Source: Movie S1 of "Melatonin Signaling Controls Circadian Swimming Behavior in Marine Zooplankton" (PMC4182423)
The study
The authors ask where melatonin is made in the larva and whether it affects ciliary swimming by day and night, using gene expression, behaviour, drug treatments, calcium imaging and electrophysiology.

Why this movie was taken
To look at neuronal activity in a living larva (about 48-52 h after fertilization) after melatonin was added to the seawater (100 µM and imaging about 20 min later, according to the methods and figures). One blastomere (CD) was injected at the two-cell stage with mRNA for the calcium sensor GCaMP6s (brighter when calcium rises), so only its descendants carry it; nuclear H2B-RFP was co-injected. Left: two-photon GCaMP6s fluorescence in grey, including the cell body and axon of a ventral cholinergic neuron. Right: a green trace with scale bars of 0.25 ΔF/F0 and 1 s; the region it measures is not labelled. Imaging was at 8.26 Hz for 2 min. No clock or spatial scale bar is visible; no untreated period is mentioned for this movie.

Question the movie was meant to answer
In the presence of melatonin, does GCaMP6s fluorescence in these cells change over time, in which cells or processes, and with what temporal pattern?

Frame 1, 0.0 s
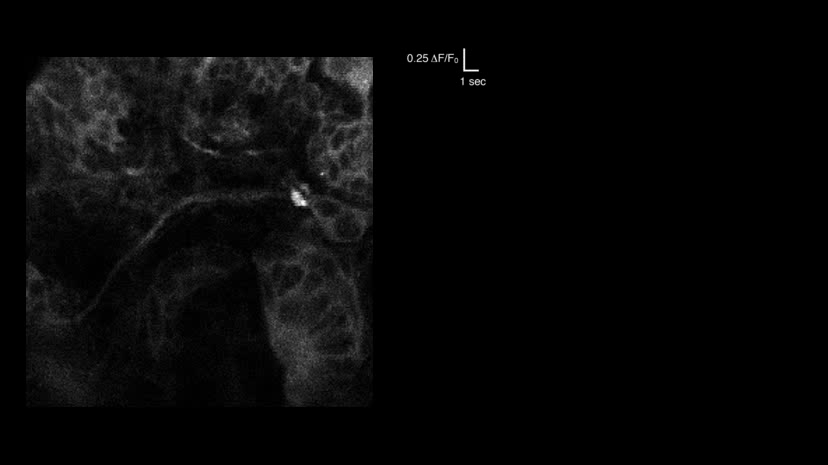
This is the head region of a swimming annelid larva, where a ventral cholinergic neuron sends a long axon in an arch across the head to the other side. In other work, ventral cholinergic motor neurons cross the midline and innervate the ciliated cells of the swimming belt; ciliated cells there beat to lift the larva and stop together at intervals, and a single cholinergic head neuron, the MC cell, is the main trigger of those arrests, with at least one ventral neuron able to add to it (PMC5531833). When a neuron fires, calcium enters through voltage-gated channels and GCaMP6s brightens. Because the sensor rises and decays slowly, it reports bursts better than single spikes. Melatonin is already in the water, so the test is whether this neuron is active under the hormone, and in what rhythm; without an untreated period, the movie alone cannot show that melatonin causes it.

For now calcium in the neuron is fairly low: its axon is a faint, continuous strand, and the cell bodies near one end are dim rings, with the sensor in the cytoplasm around darker nuclei. One frame cannot tell rest from a trough between bursts. Neighbouring cells show similar weak baseline fluorescence. A compact, very bright patch lies beside these somata; it could be autofluorescent pigment or a calcium-rich structure, and only its behaviour over time can help decide.

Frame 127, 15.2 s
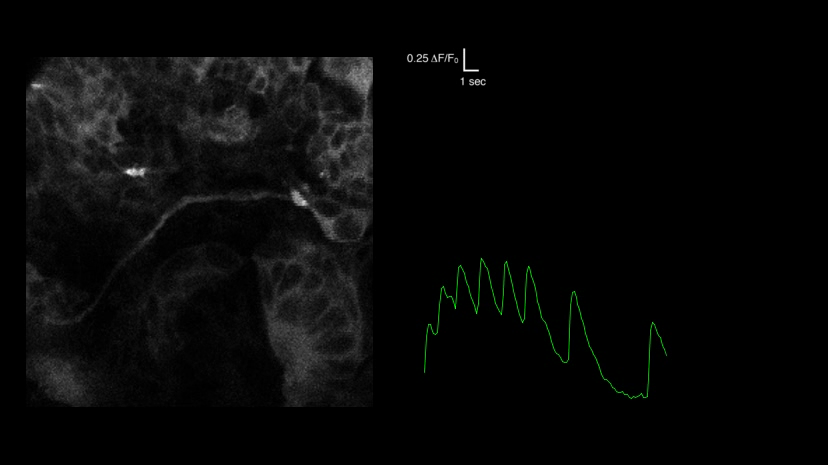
The cholinergic neuron is firing repeatedly in melatonin. Its soma and whole axon brighten together, as expected if spikes spread along the axon and open calcium channels throughout, while the soma beside it stays dim. The trace matches these changes, so it probably measures this neuron. It shows eight sharp rises with slower decays, first about 1 s apart, then 1.5, 3 and 5 s. Early rises come before calcium and sensor signal have recovered, so they stack; later ones start from lower levels. Each rise may be a short burst rather than one spike.

By 12.7 s the axon almost disappears and somatic calcium is at its lowest, so the neuron was already somewhat active when recording began. The patch beside the soma loses about half its signal between 5 and 8 s, while the neuron is still bursting, and partly recovers during the silence; pigment would not do this, so the patch probably belongs to another active process. A similar spot across the head doubles within the first second of recording and persists, possibly a photoreceptor excited by the laser. A thin fibre in the neuropil fades over the first 4-6 s, while the central neuropil brightens later, so activity is not confined to this neuron.

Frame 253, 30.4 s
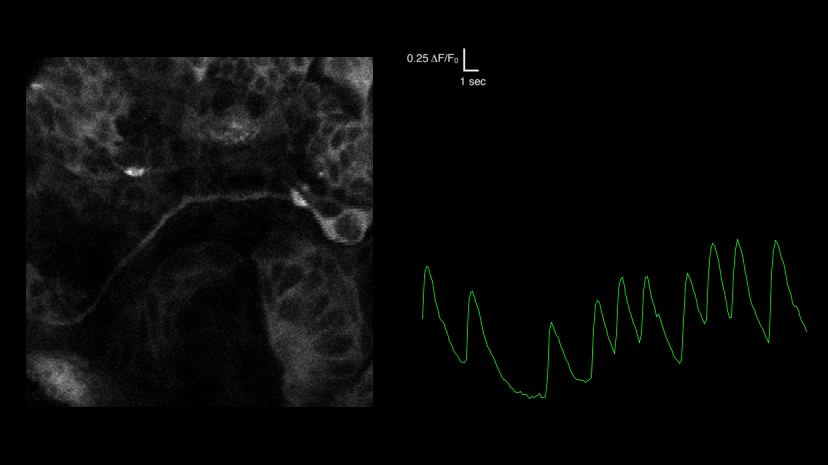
The cholinergic neuron has recovered from its pause and settled into a more regular rhythm: seven new calcium rises in about 15 s. After a gap of about 2.8 s, they come mostly 1.5 s apart, in two groups of three separated by about 2.5 s. The rises are similar in size, so the climbing peaks mainly reflect incomplete recovery between them, and the earlier slowing was not a lasting shutdown.

Soma and axon are activated together but recover differently. Both are bright at a rise, yet by 25.4 s the soma is still strong while the axon is already fading, probably because the thin axon clears calcium faster. The trace follows the soma better, so it probably measures the cell body.

The central neuropil dims while this neuron is busiest and brightens again by 27.9 s, so it runs on its own slower schedule. The patch beside the soma keeps swinging up and down, with a dip at 25-27 s, although the tissue barely moves; this is further evidence for calcium changes in a process rather than pigment.

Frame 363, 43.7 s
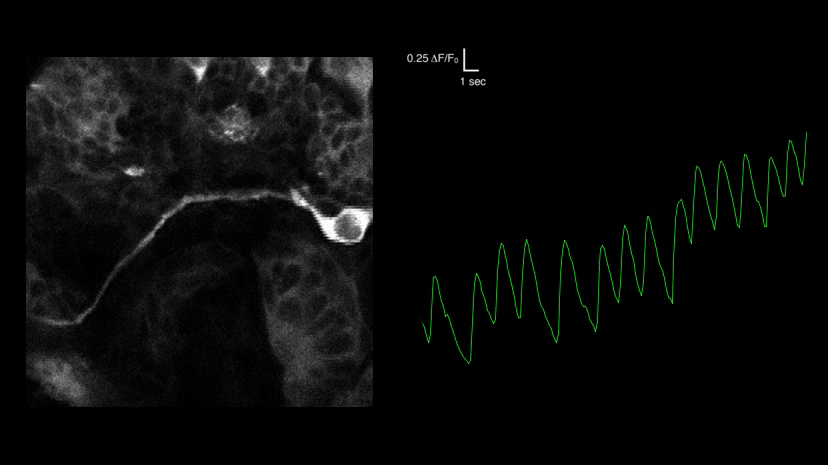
The cholinergic neuron has speeded up into a nearly unbroken train: nine complete calcium rises and the start of a tenth, mostly 1.1-1.6 s apart, with one gap near 2 s. The soma never recovers between them, so its calcium signal ratchets upward. After an especially large rise near 36 s, probably a stronger burst, the later rises become smaller. This may mean GCaMP6s is nearing saturation or calcium entry per burst is falling, so smaller rises need not mean weaker firing.

The axon again clears faster, fading at 39.2 s while the soma stays bright. The neuron's nuclear region brightens too, probably from calcium reaching sensor there or from out-of-focus cytoplasm.

Two paired cells at the head's edge and the median neuropil brighten together by 34.9 s and remain elevated without this rapid rhythm, perhaps as one connected circuit. The patch beside the soma falls to its lowest level at about 35 s, just as the soma climbs, and recovers by 40 s, so its slow changes are not set by the soma.

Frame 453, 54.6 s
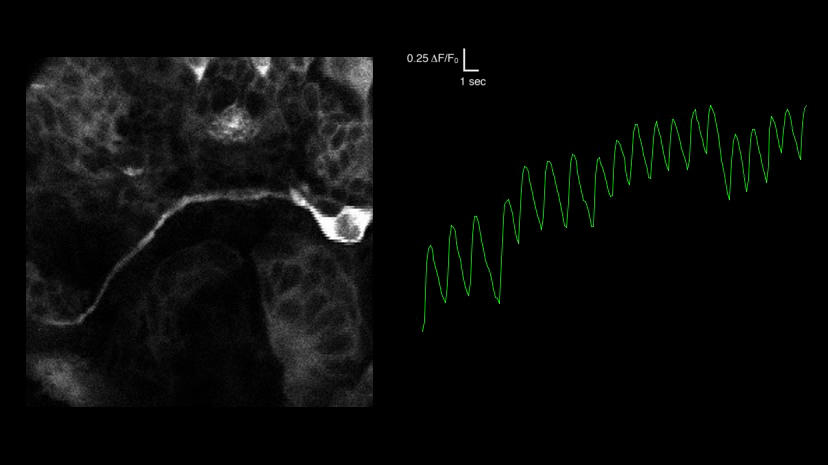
The cholinergic neuron keeps up its train and is now the most regular so far. It finishes the rise already under way and starts nine more, mostly 1.0-1.4 s apart. The long calcium climb flattens: peaks level off near the same height, probably because entry per burst is now nearly balanced by removal, or because the sensor is close to its ceiling.

A gap of about 1.4-1.5 s, ending just before 50 s, helps here. Somatic calcium falls further during it, and the next three rises are slightly larger, then shrink again as the baseline recovers. This supports a ceiling effect over a steady loss of drive, though partial recovery of calcium channels is also possible. The axon stays visible throughout, so the activity is not confined to the soma.

The median neuropil brightens further, without this fast rhythm. The spot across the head, suggested earlier to be a photoreceptor, fades after about 51 s while this neuron keeps firing, so the two are not locked together. Cilia are not visible, so the effect on arrests cannot be read here.

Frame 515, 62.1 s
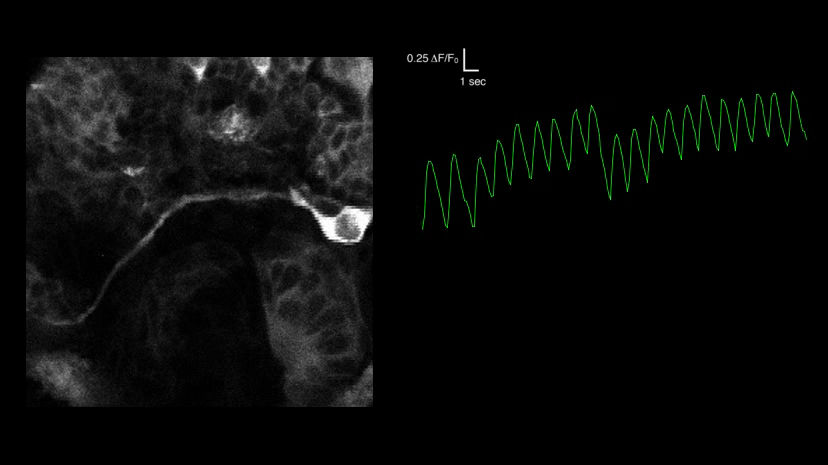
The cholinergic neuron has reached a near-steady state, with calcium entry per burst now about matched by removal between bursts. It produces six new rises in 7.5 s, mostly 1.0-1.3 s apart. Peaks creep up only slightly and troughs no longer climb steadily. The rises keep a similar size, about 0.4-0.5 ΔF/F0, and the last is a little larger after a slightly deeper fall. Because they have nearly stopped shrinking and still have distinct peaks and decays, balanced entry and removal now seems likelier than the sensor ceiling I favoured, though some compression is possible.

The regular spacing suggests a pacemaker, either in this neuron or in a circuit driving it; the movie cannot separate these. The axon is weaker now than at the start because this frame falls in a decay phase, while the soma stays bright.

The median neuropil remains elevated without this rhythm. A small cell in the cluster above the soma starts to brighten at about 57 s and gains roughly half by 62 s, and a thin process near the axon's bend brightens at about 58 s. The tissue hardly shifts, so both are probably newly active, without following each burst.

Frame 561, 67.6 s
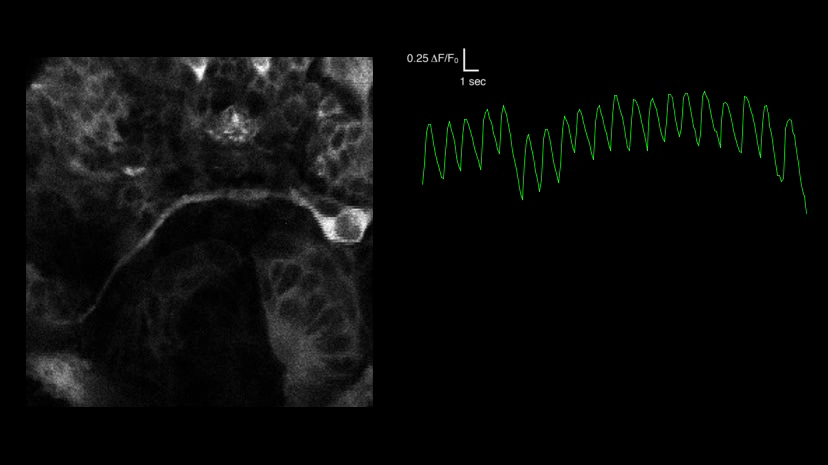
The cholinergic neuron is losing its steady rhythm, and its calcium is now falling faster than its bursts replace it. It produces four more rises in 5.5 s: the first three keep a pace of about 1.3 s, and the fourth comes after a slightly longer gap of about 1.4 s. No further rise follows before 67.6 s, about 1.5 s later, and somatic calcium drops below every trough of the past 25 s or so.

The last rise is at least as large as the others despite its lower peak, because it starts from a lower level. Calcium entry per burst therefore seems intact, and the spacing of bursts is what changes, probably through weaker rhythmic drive or a slow afterhyperpolarization built up by the long train. Soma and axon dim together, most clearly in the far axon. The balance I described at 62.1 s was therefore temporary.

The median neuropil stays bright, which argues against a general loss of signal. Whether this starts a real pause, like the one near 12 s, is not yet clear.

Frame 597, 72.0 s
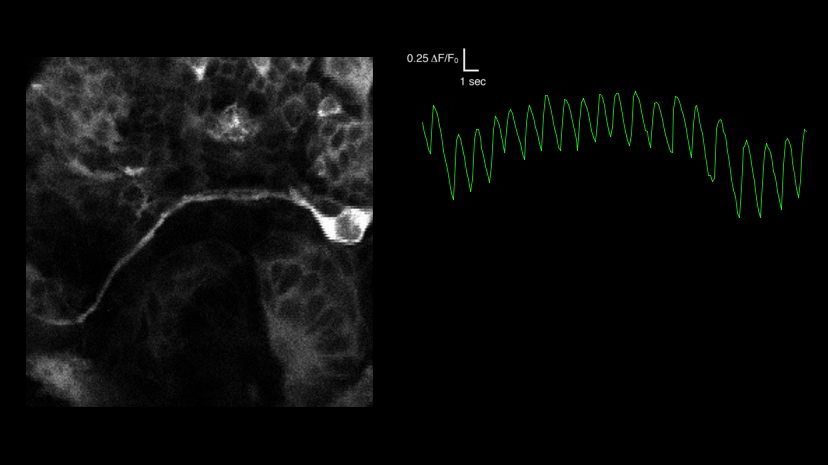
The cholinergic neuron does not pause: its bursting resumes almost at once, so the drop at 67.6 s was one long gap of about 1.6 s rather than a failure of the rhythm. Four new calcium rises follow, the first two intervals near 1.3 s and the last nearer 1.1 s. The first two troughs sit equally low, then the troughs climb as calcium again arrives faster than it is cleared. The current frame falls at a peak, with soma and axon bright together along the axon's length.

These rises are larger than those on the high plateau. That brings back some sensor compression, or partial calcium channel inactivation during the long train, which I played down at 62.1 s.

Just at this low point, between about 67.5 and 69.5 s, the small cell in the cluster above the soma brightens steeply and stays elevated, and a fibre across the head, leading to the bright spot there, becomes clearer over the same two seconds. Neither follows each burst. Their shared timing suggests a common input, which may also have slowed the cholinergic neuron, but one coincidence cannot show this.

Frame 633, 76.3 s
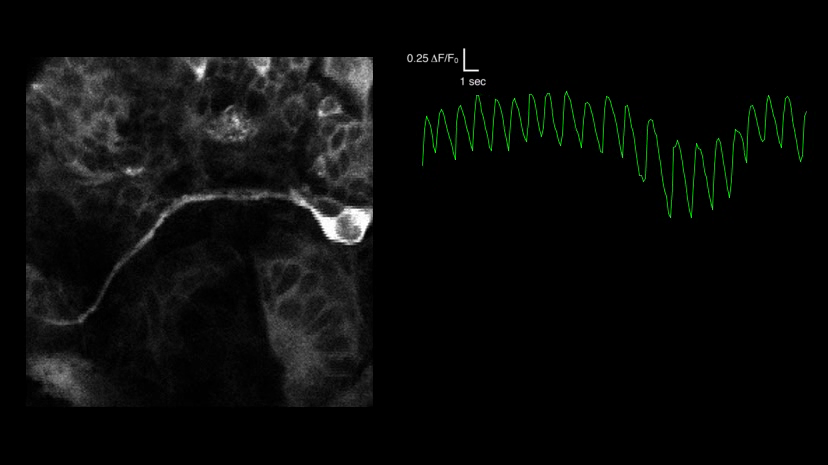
The cholinergic neuron returns almost to its earlier high calcium plateau, because slightly faster bursting leaves less time for clearance. It starts four new rises in 4.3 s, at intervals of about 1.0-1.2 s instead of the 1.3 s at the bottom of the dip. Peaks recover within two or three bursts, then level off, and the last two troughs sink a little, so entry and removal are again close to balance. A small change in burst rate is thus enough to swing mean somatic calcium widely.

The rises shrink again as the baseline climbs, as they did on the first plateau. Because their size follows the calcium level so promptly, sensor compression or calcium-dependent channel inactivation now seems likelier than slow fatigue from a long train. Soma and axon remain active together.

The fibre across the head dims while this neuron keeps bursting, and the median neuropil stays elevated, so neither follows its rhythm.

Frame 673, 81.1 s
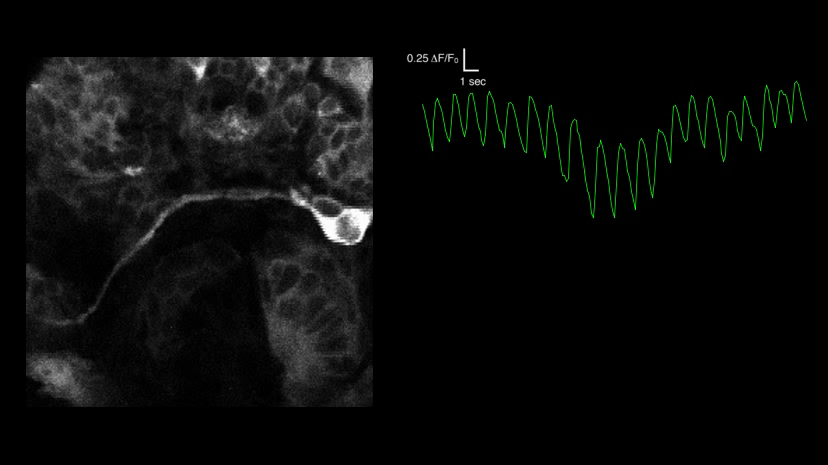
The cholinergic neuron pushes its somatic calcium above the earlier plateau, mainly because its bursts come closer together. It finishes the rise already under way and makes four more in 4.8 s, with the spacing shortening from about 1.2 s to 0.9-1.0 s. The last troughs climb and the peaks exceed any on the first plateau, so that plateau was not a hard sensor ceiling.

Burst size also varies: the first rise is small although it starts from a deep trough, while a later one is large and ends high. This weakens my claim at 76.3 s that size simply follows the calcium level; the number of spikes per burst probably varies too.

The current frame falls in a decay, with the axon dimmer while the soma stays bright. The cell touching the soma becomes a clearer ring, and the median neuropil looks dimmer. A small focus shift could explain both, and could add slightly to the somatic rise, but not to its rhythm.

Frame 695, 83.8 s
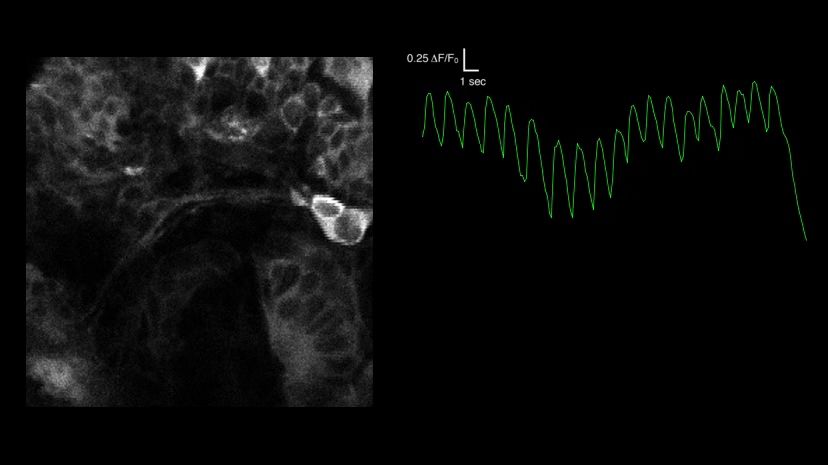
The cholinergic neuron breaks off its train just as the cell touching it switches on. It fires one more burst near 81.4 s, then misses the one due about a second later. Somatic calcium falls for over 2 s, below every trough of the past 45 s, and the axon almost disappears.

The adjacent cell had been brightening slightly for several seconds; its steep rise starts with that last burst, within about 0.3 s, so before the missed one, and it keeps climbing while its neighbour fades. These opposite changes make focus drift, which I suggested at 81.1 s, a poor explanation. The cell may inhibit the cholinergic neuron, or a shared input may excite one and silence the other; a single switch cannot decide. In other Platynereis work, serotonergic ciliomotor neurons are active in antiphase to cholinergic ones, and one ventral cholinergic neuron also fires out of phase with the ciliary band (PMC5531833), so this cell could be either type; its transmitter is unknown here.

Thin strands beside the main axon, invisible during the train, appear from about 82.5 s as the axon dims, so they probably include this cell's neurite. A cell beside the median neuropil also becomes clearer from about 81 s, and the neuropil itself starts to dim after 83 s, so the switch may involve a wider circuit.

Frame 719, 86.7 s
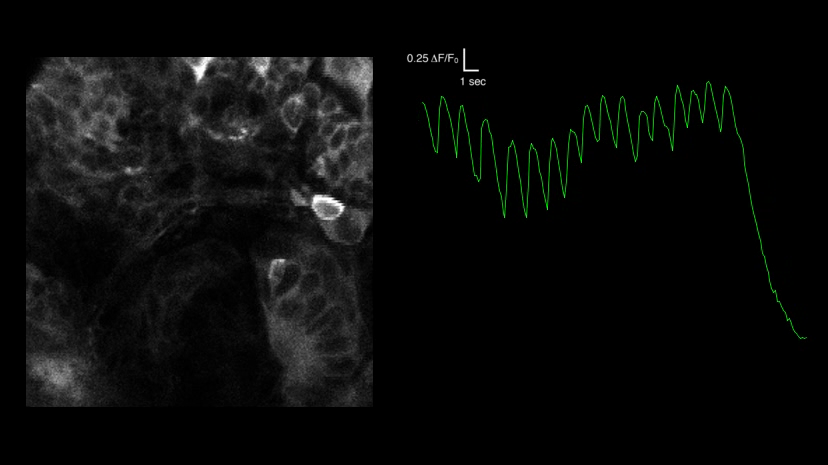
The cholinergic neuron is now in a true pause, with no burst for about 5 s since the one near 81.4 s, about as long as the longest earlier gap. Somatic calcium falls smoothly, losing half its elevation in roughly 2 s, then slows and is nearly flat by 86.7 s. That is the course expected when entry stops and pumps, buffers and slow sensor unbinding bring the signal down; the small steps near 85 s are no larger than noise. It levels off about 0.6 ΔF/F0 above the silence near 13 s, so some calcium or background signal has built up. The soma is now a dim ring and its axon has almost vanished.

The cell touching it stays bright throughout, without visible pulses. This fits sustained inhibition, or a shared input holding the two in opposite states. The thin strands beside the axon stay bright too, even brightening slightly while the cholinergic axon fades. They therefore do not belong to that axon, and are probably neurites of the ring-like cell or of neurons active with it.

From about 85.5 s, a cell in the cluster across the axon tract brightens along its rim. It lags the switch by about 4 s, so it may be a delayed target or independently active. The median neuropil loses about a fifth of its brightness over this pause.

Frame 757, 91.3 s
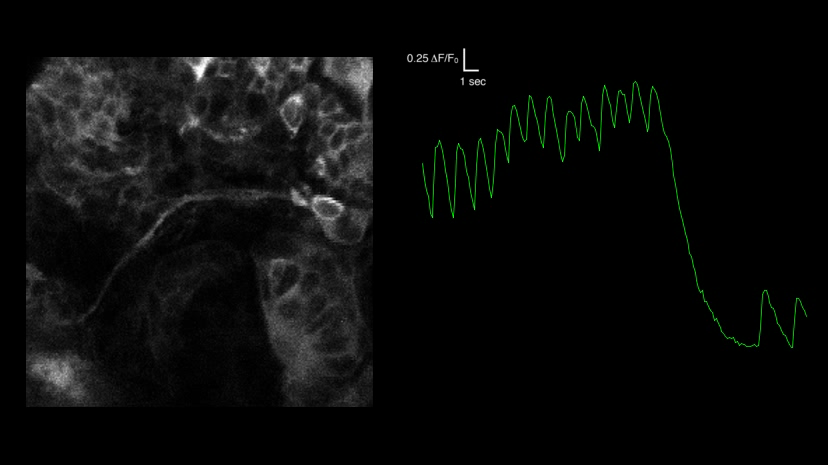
The cholinergic neuron ends its pause and fires two well-separated calcium rises, about 88.2 and 90.4 s, so it was silent for roughly 7 s, its longest gap so far. The axon brightens along its length again. Each rise is about 0.5-0.6 ΔF/F0, and the first falls fully back to the floor of the pause before the second begins, so calcium does not stack. This shows that a gap just over 2 s is enough for clearance after an isolated burst. The long preceding fall was instead the unloading of calcium built up by the train.

The neighbouring ring-like cell is still bright at the first burst and is clearly dimmer by 91.3 s, though it still outshines the soma. If it inhibits this neuron, its hold is not absolute, although slow sensor decay could hide an earlier stop in its firing. The thin strands beside the axon and the rim-bright cell across the tract fade with it, which fits a circuit-wide switch back, though not proof of connection. Not everything reverses: the median neuropil goes on dimming, while cells at either side of it grow brighter.

Compact structures where the axon meets the somata brighten by 91.3 s, so they probably belong to an active neuron rather than pigment.

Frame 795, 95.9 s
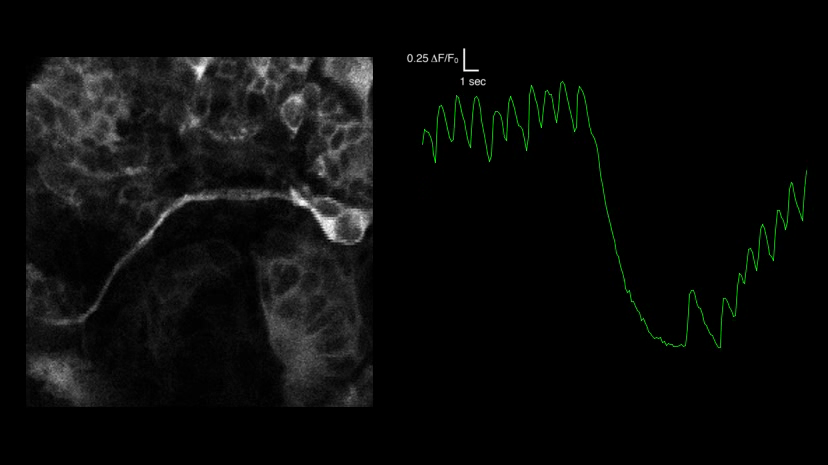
The cholinergic neuron is back in a full train, bursting faster than at any earlier time. Six new calcium rises start between 91.3 and 95.9 s, about 0.6-1.0 s apart. Each is roughly 0.4-0.5 ΔF/F0, and clearance cannot keep up, so somatic calcium regains about two-thirds of its former height. These rises are smaller than those in the dip near 70 s despite a lower starting level, so sensor ceiling cannot explain their size; probably each burst holds fewer spikes.

Calcium signal fills the axon out to its far end, and a bright stalk now joins it to the soma, so at least part of the compact structure there is probably the neuron's own process.

The ring-like cell, already dimming since bursting resumed, falls below the soma near 92 s and keeps fading as the train builds. The rim-bright cell across the tract and the thin strands beside the axon fade with it. This second, opposite switch strengthens the case for alternating circuit states, though not for direct inhibition. The median neuropil reaches its lowest level near 95 s, several seconds after bursting resumed, so it is not simply driven by this neuron.

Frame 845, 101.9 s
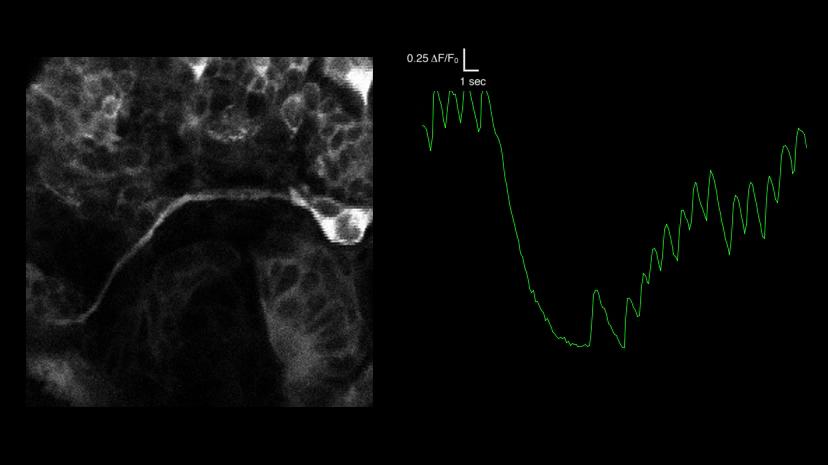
The cholinergic neuron keeps bursting, but its climb stalls when the spacing lengthens, then resumes. After a gap of about 1.4-1.5 s, somatic calcium falls and then holds for three rises; the last two come 0.8-1.0 s apart and lift it to about four-fifths of its height before the pause. That makes five new rises, again showing burst rate setting mean calcium.

Most are 0.5-0.6 ΔF/F0, only slightly larger than during the early climb although they start higher. I then blamed fewer spikes per burst, but two simpler effects could contribute: slightly longer gaps let calcium fall further before each rise, and GCaMP6s is cooperative and under-reports calcium entry at low levels.

The ring-like neighbour stays comparatively dim throughout, which is consistent with the alternating states. Elsewhere, the median neuropil starts to recover from about 96 s, a ring-shaped cell in the cluster across the head brightens from about 97-98 s, and a cell or process at the head's edge above the soma brightens strongly by 99.8 s. None follows each burst, so they probably share a slower change in circuit state, if they are connected at all.

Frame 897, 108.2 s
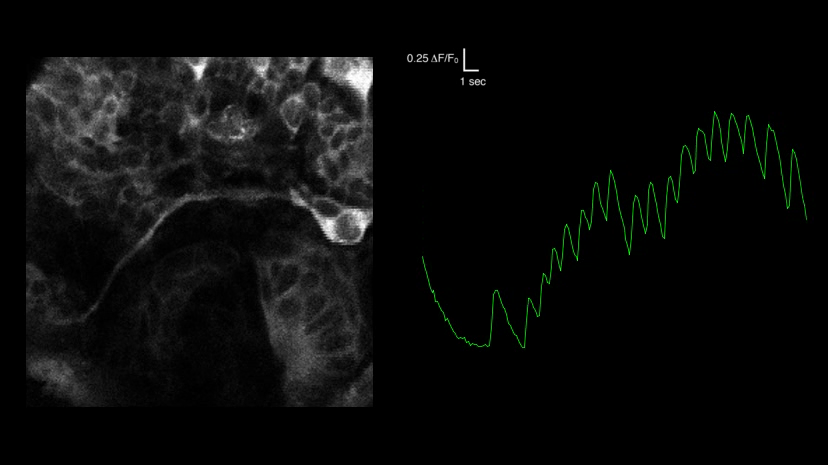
The cholinergic neuron tops out and starts to slow, so clearance again overtakes entry. It makes five new calcium rises: the first three, about 1 s apart, hold somatic calcium at roughly nine-tenths or less of its pre-pause height. The spacing then stretches to about 1.3 and 1.5 s, and by 108.2 s the soma is falling below every trough since about 100 s, with the axon dimmer along its length.

The bursts themselves do not fail. Rises shrink to about 0.35 ΔF/F0 at the top, then grow to 0.5-0.6 as the level drops and gaps lengthen. This fits sensor compression or channel recovery between bursts, and points to slower drive rather than weaker bursts.

The ring-like neighbour stays dim, unlike at the 82 s switch. Slowing therefore does not need that cell to become active, and this resembles the brief dip near 67 s more than a pause so far. The median neuropil and the head-edge cell stay bright, without following this slowing.

